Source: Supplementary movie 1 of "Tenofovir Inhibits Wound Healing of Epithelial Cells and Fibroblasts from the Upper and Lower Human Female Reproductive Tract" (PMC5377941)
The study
The authors grow primary epithelial cells and fibroblasts from the human female reproductive tract (endometrium, endocervix, ectocervix; hysterectomy tissue) to confluence, scratch them with a pipette tip, and test whether the anti-HIV drugs tenofovir and tenofovir alafenamide affect what happens after injury.

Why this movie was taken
It is part of the basic description of the scratch model, using endometrial epithelial cells. No drug is mentioned for this movie, so the cells are presumably untreated, but this is not stated outright. Cells were plated in a 96-well plate, scratched, and placed immediately in an IncuCyte Zoom imager (10X objective). Single panel, greyscale, no fluorescent marker described. The caption gives 48 h after scratch; the printed clock runs from day 0, 0:00 to day 1, 21:00 (45 h). The methods say one image every 2 h, but about 46 distinct frames over 45 h suggest about 1 h per frame. No scale bar is given.

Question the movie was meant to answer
What do the endometrial epithelial cells and the scratched area do over the two days after a scratch, and through what cell behaviour?

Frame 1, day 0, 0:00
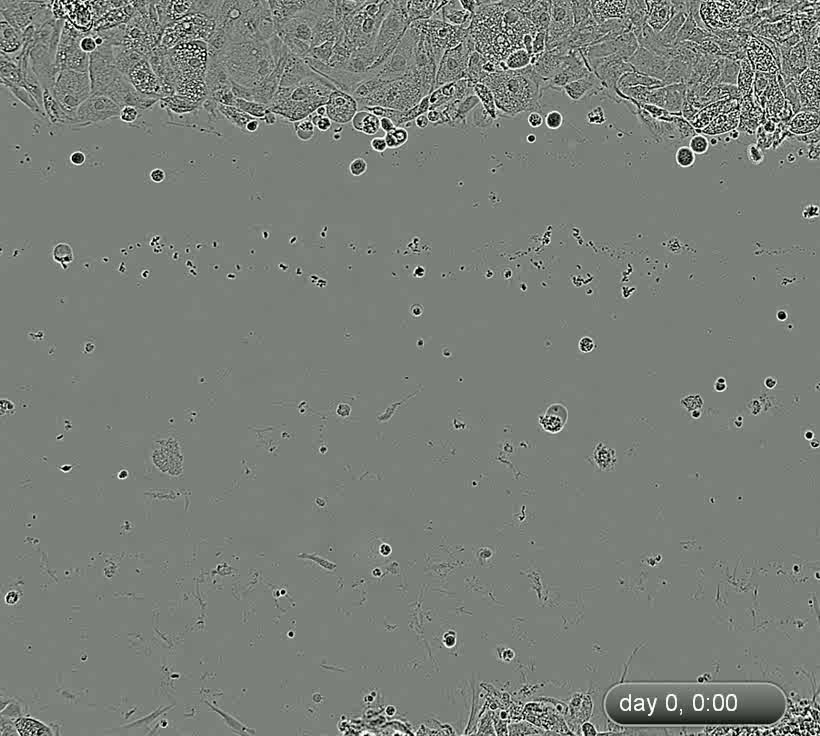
Endometrial epithelial cells line the uterine cavity and glands as a continuous, junction-bound sheet, and in the body they resurface the lining after each menstruation. Here the cells were grown to confluence and scratched, which removes neighbours and so frees one side of each margin cell. In other epithelia, damage signals such as released ATP and EGF-receptor ligands, along with the loss of contact, prompt margin cells to extend Rac-driven lamellipodia and pull followers along through cadherin junctions. The movie asks whether these cells close the gap this way, by crawling as a sheet, or by scattering singly or dividing.

At time zero the wound is fresh and open. One margin retains a broad sheet of closely packed polygonal cells, many of them granular or vacuole-filled, while only the fringe of the opposite margin is in view. Rounded cells along the edge have probably been torn loose or injured, and no broad lamellipodia are obvious yet. The bare zone holds cell fragments and, toward the far margin, faint fibrous traces that may be torn cell remnants or matrix. A few spindle-shaped cells remain attached there; they could be surviving epithelial cells or stromal fibroblasts, and without a marker I can't tell which.

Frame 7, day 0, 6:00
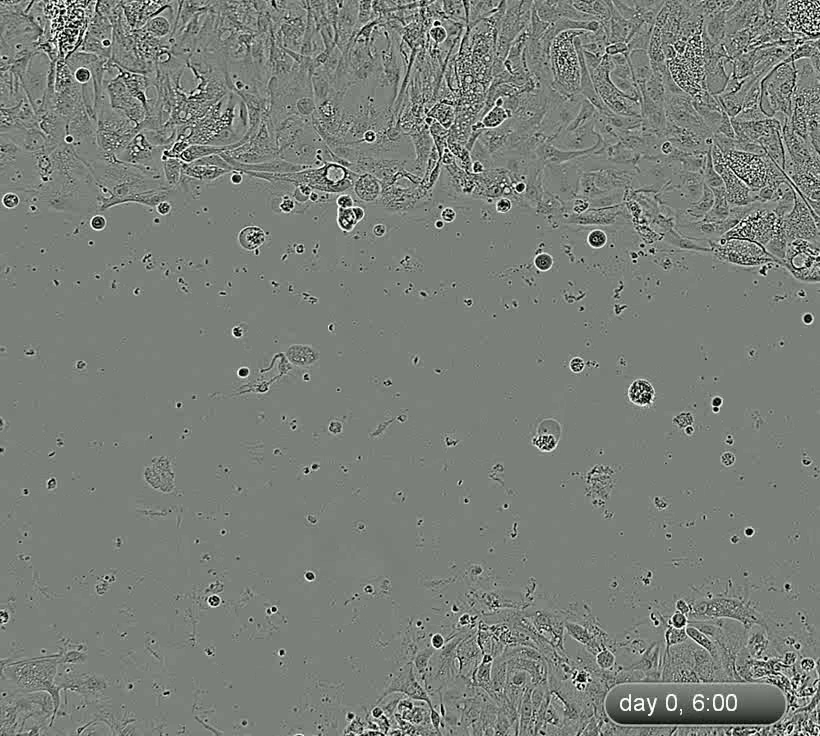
The endometrial epithelial cells have begun closing the wound by moving as connected sheets. Both margins advance from the first hours, by roughly one to two cell lengths in six hours, leaving only debris and isolated cells in the gap between them. Rows behind the front move too, spreading thinner and stretching toward the wound. They probably crawl as well as being pulled through their junctions; in other epithelia follower cells put out cryptic lamellipodia of their own (PMC8265563).

The fronts are uneven. Several margin cells lie flattened along the wound edge, and vacuole-filled cells travel within the sheet. The smooth, taut stretches of edge could reflect an actomyosin cable beside crawling lamellipodia, but without an actin label I can't separate the two.

The round cells ahead shift between frames without spreading, so they are probably loose, not scouts. One spindle shape in the gap never changes and is probably a remnant, but another draws in within three hours to a compact round body that stays put, as a cell losing its adhesions would. A small clump also settles on the bare plastic in the first hour and leaves a granular body and a tailed cell that scarcely migrate. I see no clear divisions, and this early advance needs none.

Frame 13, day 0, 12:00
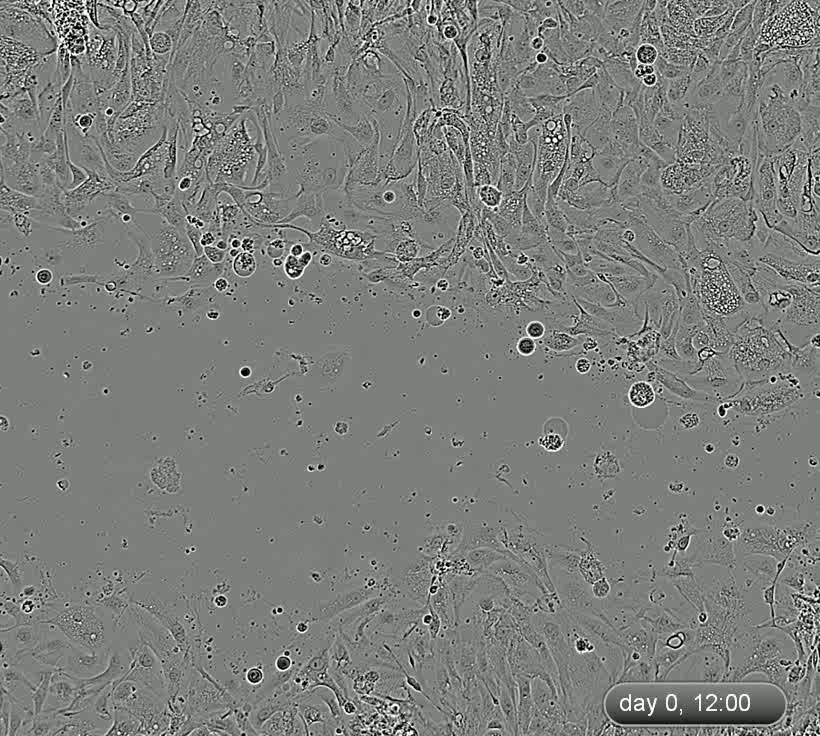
The endometrial epithelial sheets are still closing the wound, and their cohesion shows clearly. The main margin advances about one to three cell lengths, fastest on the flank already ahead. As the opposite margin also advances, the gap on that flank shrinks by more than half.

A vacuole-filled cell some rows back moves nearly as far as the front and keeps its place behind the margin cells, so the followers are not just a passive layer. The small lag between them stretches the sheet, and many cells now lie elongated toward the wound. Probably cadherin junctions transmit the pull while followers also crawl. One vacuole-filled margin cell stays stretched along the edge for most of the interval, so it is moving sideways-on; this fits cable tension or pushing from behind, alongside crawling.

The sheet carries rounded cells just ahead of it and gathers debris at its edge, supporting the view that they are loose. One large round cell in the gap grows a clear blister, probably membrane failure in a dying cell. I see no clear division.

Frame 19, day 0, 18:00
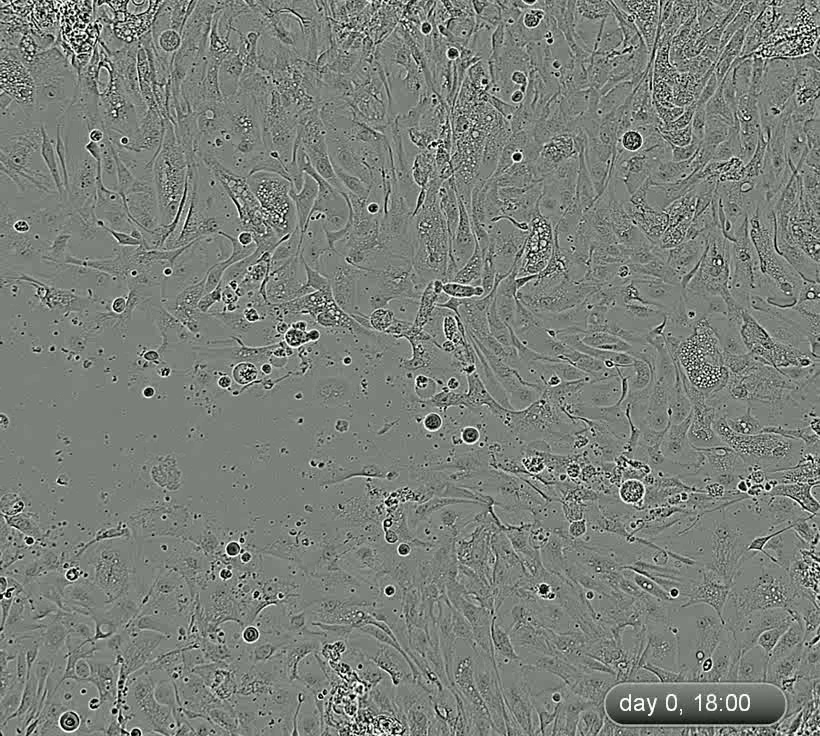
The endometrial epithelial sheets have met along the flank that was already ahead, while the other flank remains open. Both margins contributed, and the remaining gap narrows from that contact like a closing zip, though unequal starting distance and speed could explain this as well as pulling at the meeting point.

Debris and rounded cells, including a large round one carried ahead of the front, now lie trapped along the seam. Cells there abut, but without a junction marker I can't tell whether they have rebuilt cadherin contacts. A vacuole-filled cell several rows back keeps moving forward into the last hours, so contact inhibition has not yet stopped the sheet.

Two round cells still travel ahead of the open front, drifting apart without spreading, probably pushed or carried on thin lamellipodia. A lone flat cell in the gap moves far less than the sheets. I see no clear division, so collective migration and spreading still account for the closure.

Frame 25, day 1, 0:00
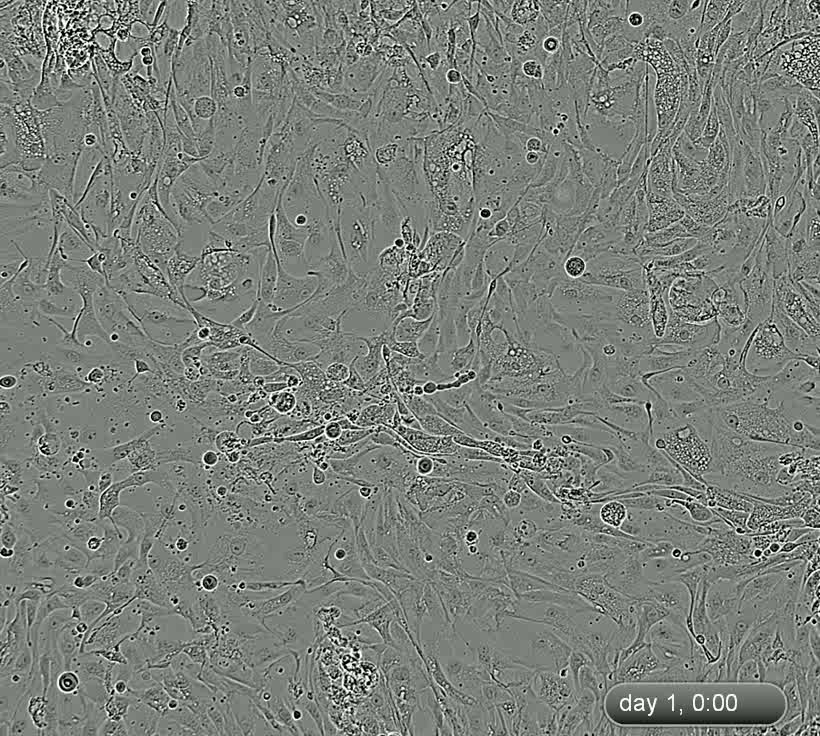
The endometrial epithelial sheets have now met across most of the wound, and the junction extended progressively from the first contact, reaching mid-field about three to four hours into the interval. On the last flank a narrow, debris-strewn gap remains, with both margins still approaching.

Closing has not stopped the sheet. A large vacuole-filled cell behind the older contact keeps moving forward while the seam beside it shifts only slightly, so the distance between them roughly halves. Tissue that was stretched during the advance is now being compressed. Contact inhibition probably halts cells at the seam first, while followers keep coming.

Along the seam, cells lie long and thin, parallel to it, probably squeezed sideways or repolarised by collision. Junction repair remains unproven, and some could be fibroblasts.

The two round cells that preceded the front end up at the seam without ever spreading, supporting passive carriage. One compact cell breaks into a string of beads that swivels over the sheet, probably a loosely attached, dying cell. I see no clear division.

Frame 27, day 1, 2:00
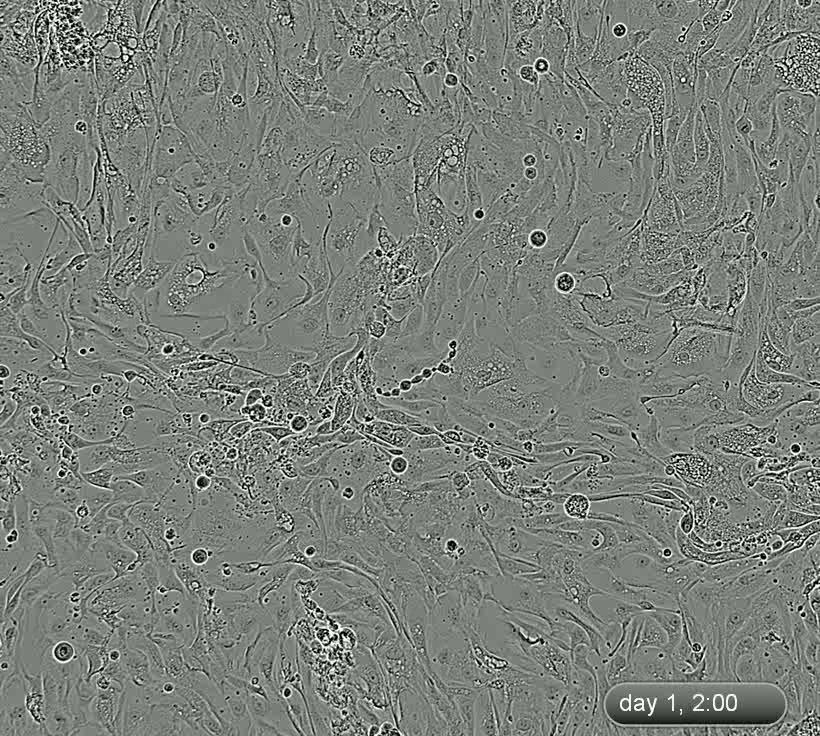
The endometrial epithelial sheets are finishing closure, and the joined tissue is still flowing. On the last flank, flattened cells now span most of the debris-strewn gap, although thin lamellae and bare plastic are hard to tell apart here.

The opposite sheet keeps advancing, carrying its embedded clump of debris and rounded cells with it. Cells and trapped debris near the mid-seam also slide sideways toward the flank that closed last, while clusters far behind the seam hardly move, so this is not stage drift. Cells are probably crawling or being drawn toward the remaining low-density space.

At the older contact, the seam's long cells now bow into the opposite sheet as vacuole-filled cells arrive behind them. This junction is therefore yielding, not simply halting, as I suggested; unequal pushing or traction could explain it.

One vacuole-filled cell develops a large clear compartment within an hour, perhaps by vacuole fusion. A round cell appears over the sheet where a blurred disc lay before, more likely settling than entering mitosis. I see no clear division.

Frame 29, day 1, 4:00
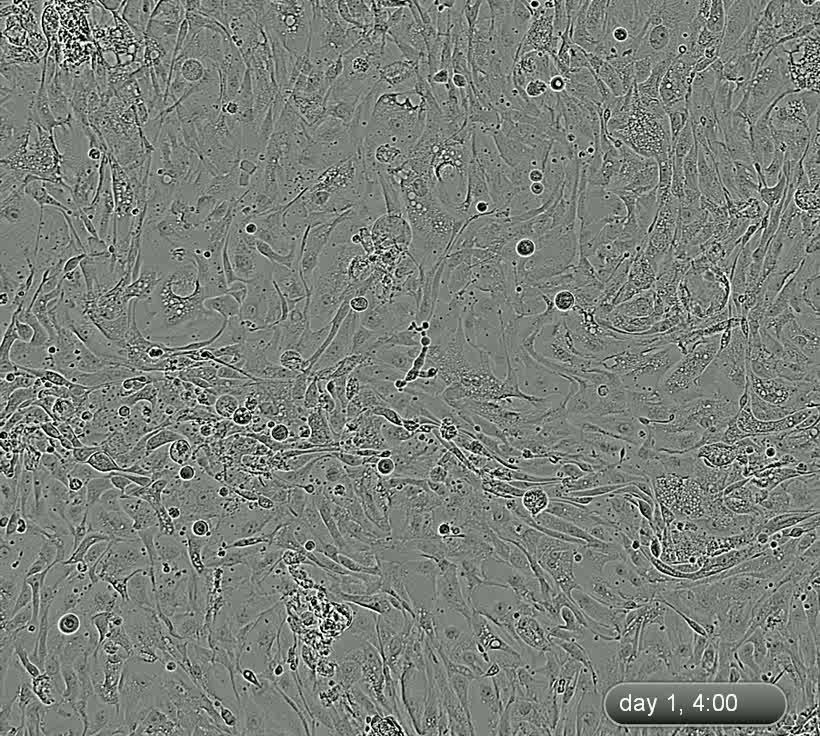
The endometrial epithelial sheets now press together on the last flank, so closure gives way to compression and rearrangement. The opposite sheet still advances there: a round cell it carries comes about a quarter closer to one lodged in the debris-strewn strip. Cells within the strip are more sharply outlined, probably thickening as space runs out. I see no clear remaining gap, though thin lamellae make this hard to confirm.

At the older contact, motion runs the other way: a vacuole-filled cell advances and the seam's long cells bow deeper into the opposite sheet. Between these flanks, mid-seam cells keep sliding sideways, while distant clusters stay put. This shear resembles the swirling flow of other confluent epithelia, where neighbours transmit traction through junctions; here that coupling is a guess.

The clear compartment noted earlier disappears and partly returns within two hours, which weakens my vacuole-fusion idea; reshaping or focus could explain it. I see no clear division.

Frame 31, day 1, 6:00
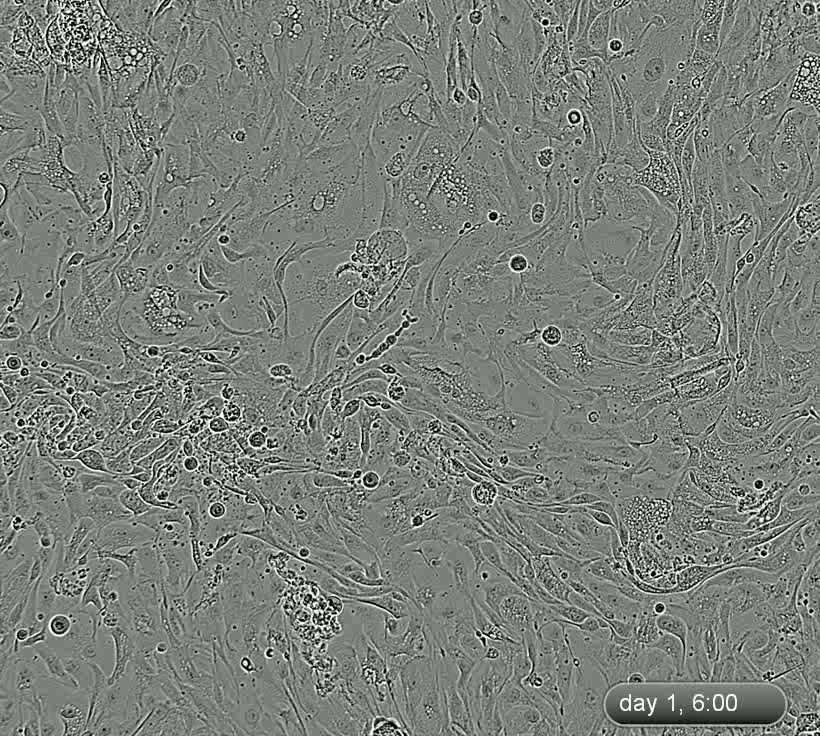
The endometrial epithelial cells are now packing and shearing within the joined sheet. On the last flank, the far margin of the strip barely moves, while the opposite sheet still edges in, carrying a round cell toward the debris. Cells there become narrower and more sharply outlined, curving around trapped debris, so crowding is probably making them taller.

A large round cell at mid-seam slides about two of its diameters toward that flank, covering more ground in the first hour than the second. The vacuole-filled cell at the older contact now drifts the same way while still pushing into the opposite sheet, so sideways flow has spread there too. Cells well behind it keep advancing, suggesting that followers still generate traction.

Two vacuole-filled cells lose their large clear compartments, one within an hour, leaving many small vacuoles. This further weakens my fusion idea and favours transient reshaping or emptying. I see no clear division.

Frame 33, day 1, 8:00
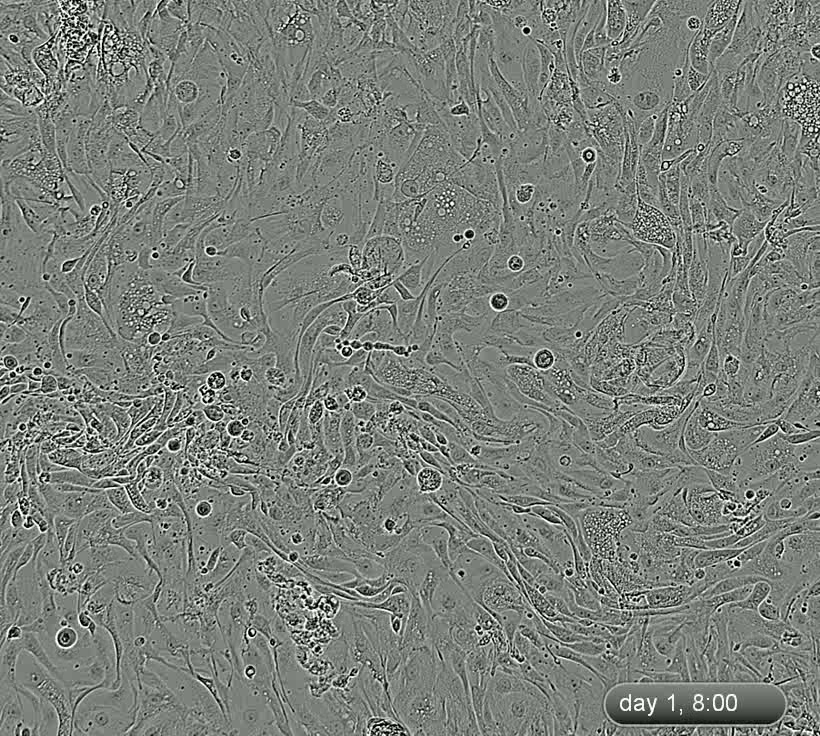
The endometrial epithelial cells keep flowing through the joined sheet hours after the visible gap has gone. The large round cell at mid-seam slides about two more of its diameters toward the last flank, covering similar ground each hour. That flank already looks crowded, so low-density space alone cannot explain this; cells may be keeping their polarity or being pushed by followers.

At the older contact, the vacuole-filled cell now moves mostly sideways, narrowing while pressing only slightly deeper into the opposite sheet. Resistance there is probably diverting its motion along the seam. Behind it, another vacuole-filled cell and several round cells still advance clearly, so compression continues.

In the last strip, round cells shift toward the main sheet and sideways, while elongated cells align more closely along the strip, consistent with squeezing between the sheets. Distant debris clusters barely move. The beaded string swivels mainly in the first hour, supporting loose attachment. I see no clear division.

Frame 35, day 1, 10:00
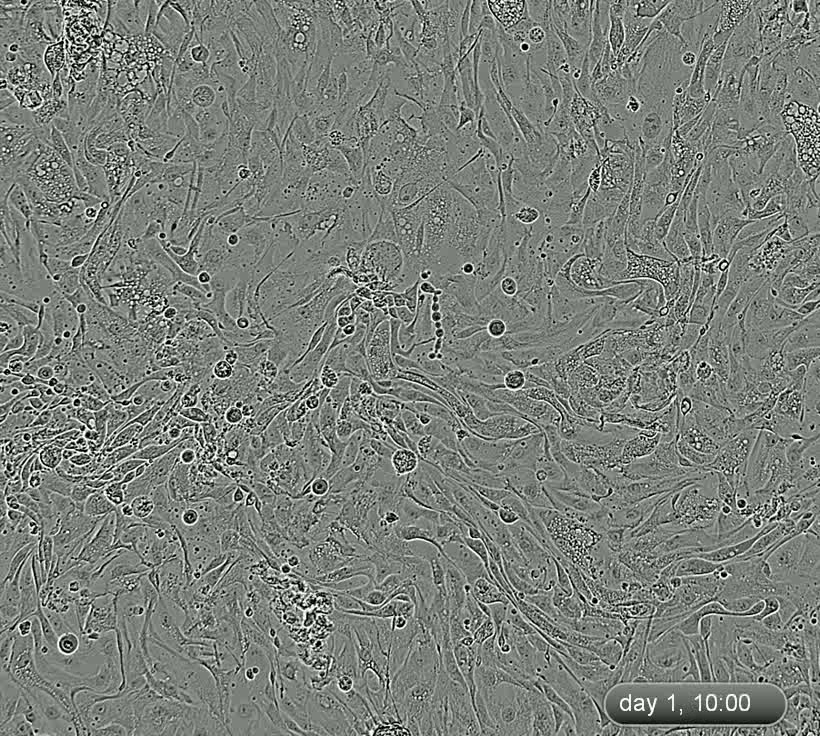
The endometrial epithelial cells keep flowing, but the seam is yielding in new ways. On the last flank, the crowded strip is loosening: round cells nearest the main sheet drift toward it, while those on the opposite side drift back into the opposite sheet. The tight, curved bundles open into a broader array of oblique cells. Squeezing has therefore eased here, reversing the earlier convergence; perhaps compressed cells are spreading outward, though loosely attached cells are imperfect markers.

The large round cell at mid-seam covers about one and a half diameters, roughly two-thirds of its earlier rate, and veers toward the main sheet. At the older contact, the vacuole-filled cell slides sideways without clearly pressing deeper, supporting resistance from the opposite sheet. Followers behind it still advance, so contact inhibition remains incomplete.

The beaded string swings by roughly a right angle in the second hour, again fitting loose attachment. I see no clear division.

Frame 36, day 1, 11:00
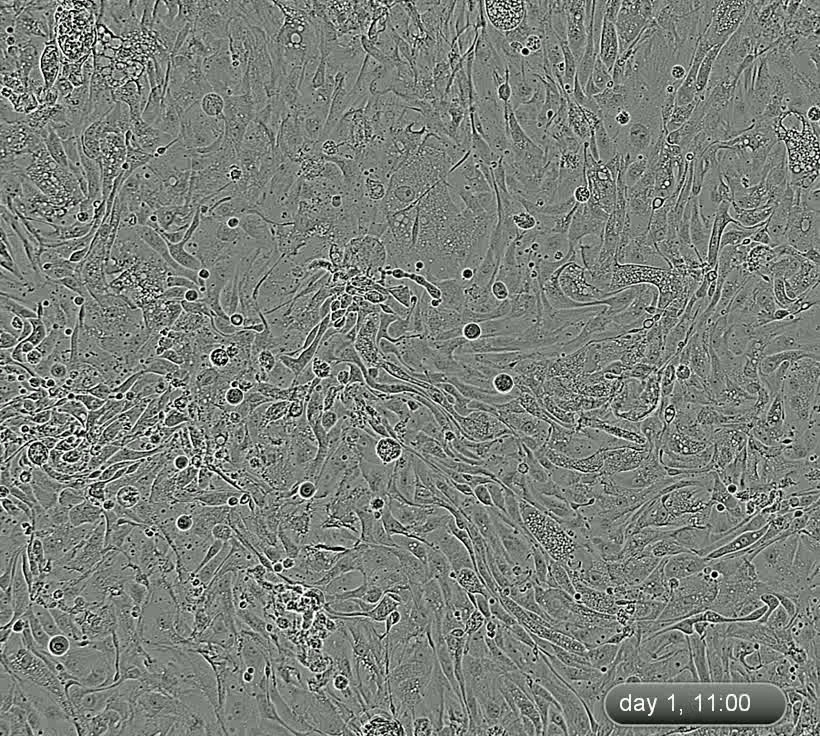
The endometrial epithelial cells keep flowing along the seam at the pace they had eased to, neither recovering nor stopping. The large round cell at mid-seam covers about two-thirds of its diameter in this hour, again veering toward the main sheet. At the older contact, the vacuole-filled cell slides about a quarter of its length sideways without pressing deeper. A round cell just behind the seam edges only slightly, both along the seam and toward it, while rows farther back still advance. Push from behind is probably being turned into flow along the seam where the opposite sheet resists, though more slowly close to the seam.

The last strip keeps loosening in its middle: round cells on its two sides move farther apart, although a tight whorl persists nearby. Relaxation is therefore local, and loose cells remain imperfect markers.

The beaded string swings widely again. A distant vacuole-filled cell gains clear compartments within the hour, which fits rapid vacuole remodelling, though focus could contribute. I see no clear division.

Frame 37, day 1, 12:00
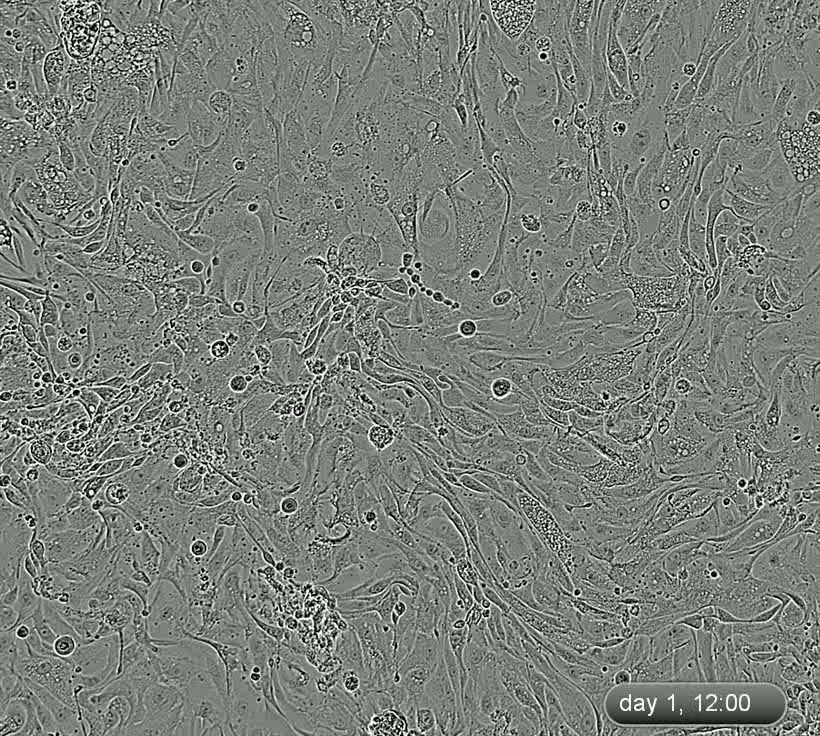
The endometrial epithelial cells keep rearranging within the joined sheet, and flow along the seam becomes uneven. The large round cell at mid-seam again covers roughly two-thirds of its diameter, so its pace is unchanged, while the vacuole-filled cell at the older contact shifts only slightly and becomes longer and narrower. It is probably being squeezed by followers, since several round cells behind the seam still advance toward it.

Loosening in the last strip now includes the tight whorl that persisted earlier: its curved bundles open into oblique cells. Round cells on either side continue to move apart, with two shifting deeper into the opposite sheet. Crowding is probably being relieved by local spreading.

Behind the older contact, a vacuole-filled cell draws in a long arm and becomes compact, perhaps by releasing adhesions. Another loses its large clear compartment, again showing that these changes reverse quickly. The beaded string straightens and its beads separate, consistent with fragmentation of a dying cell. I see no clear division.

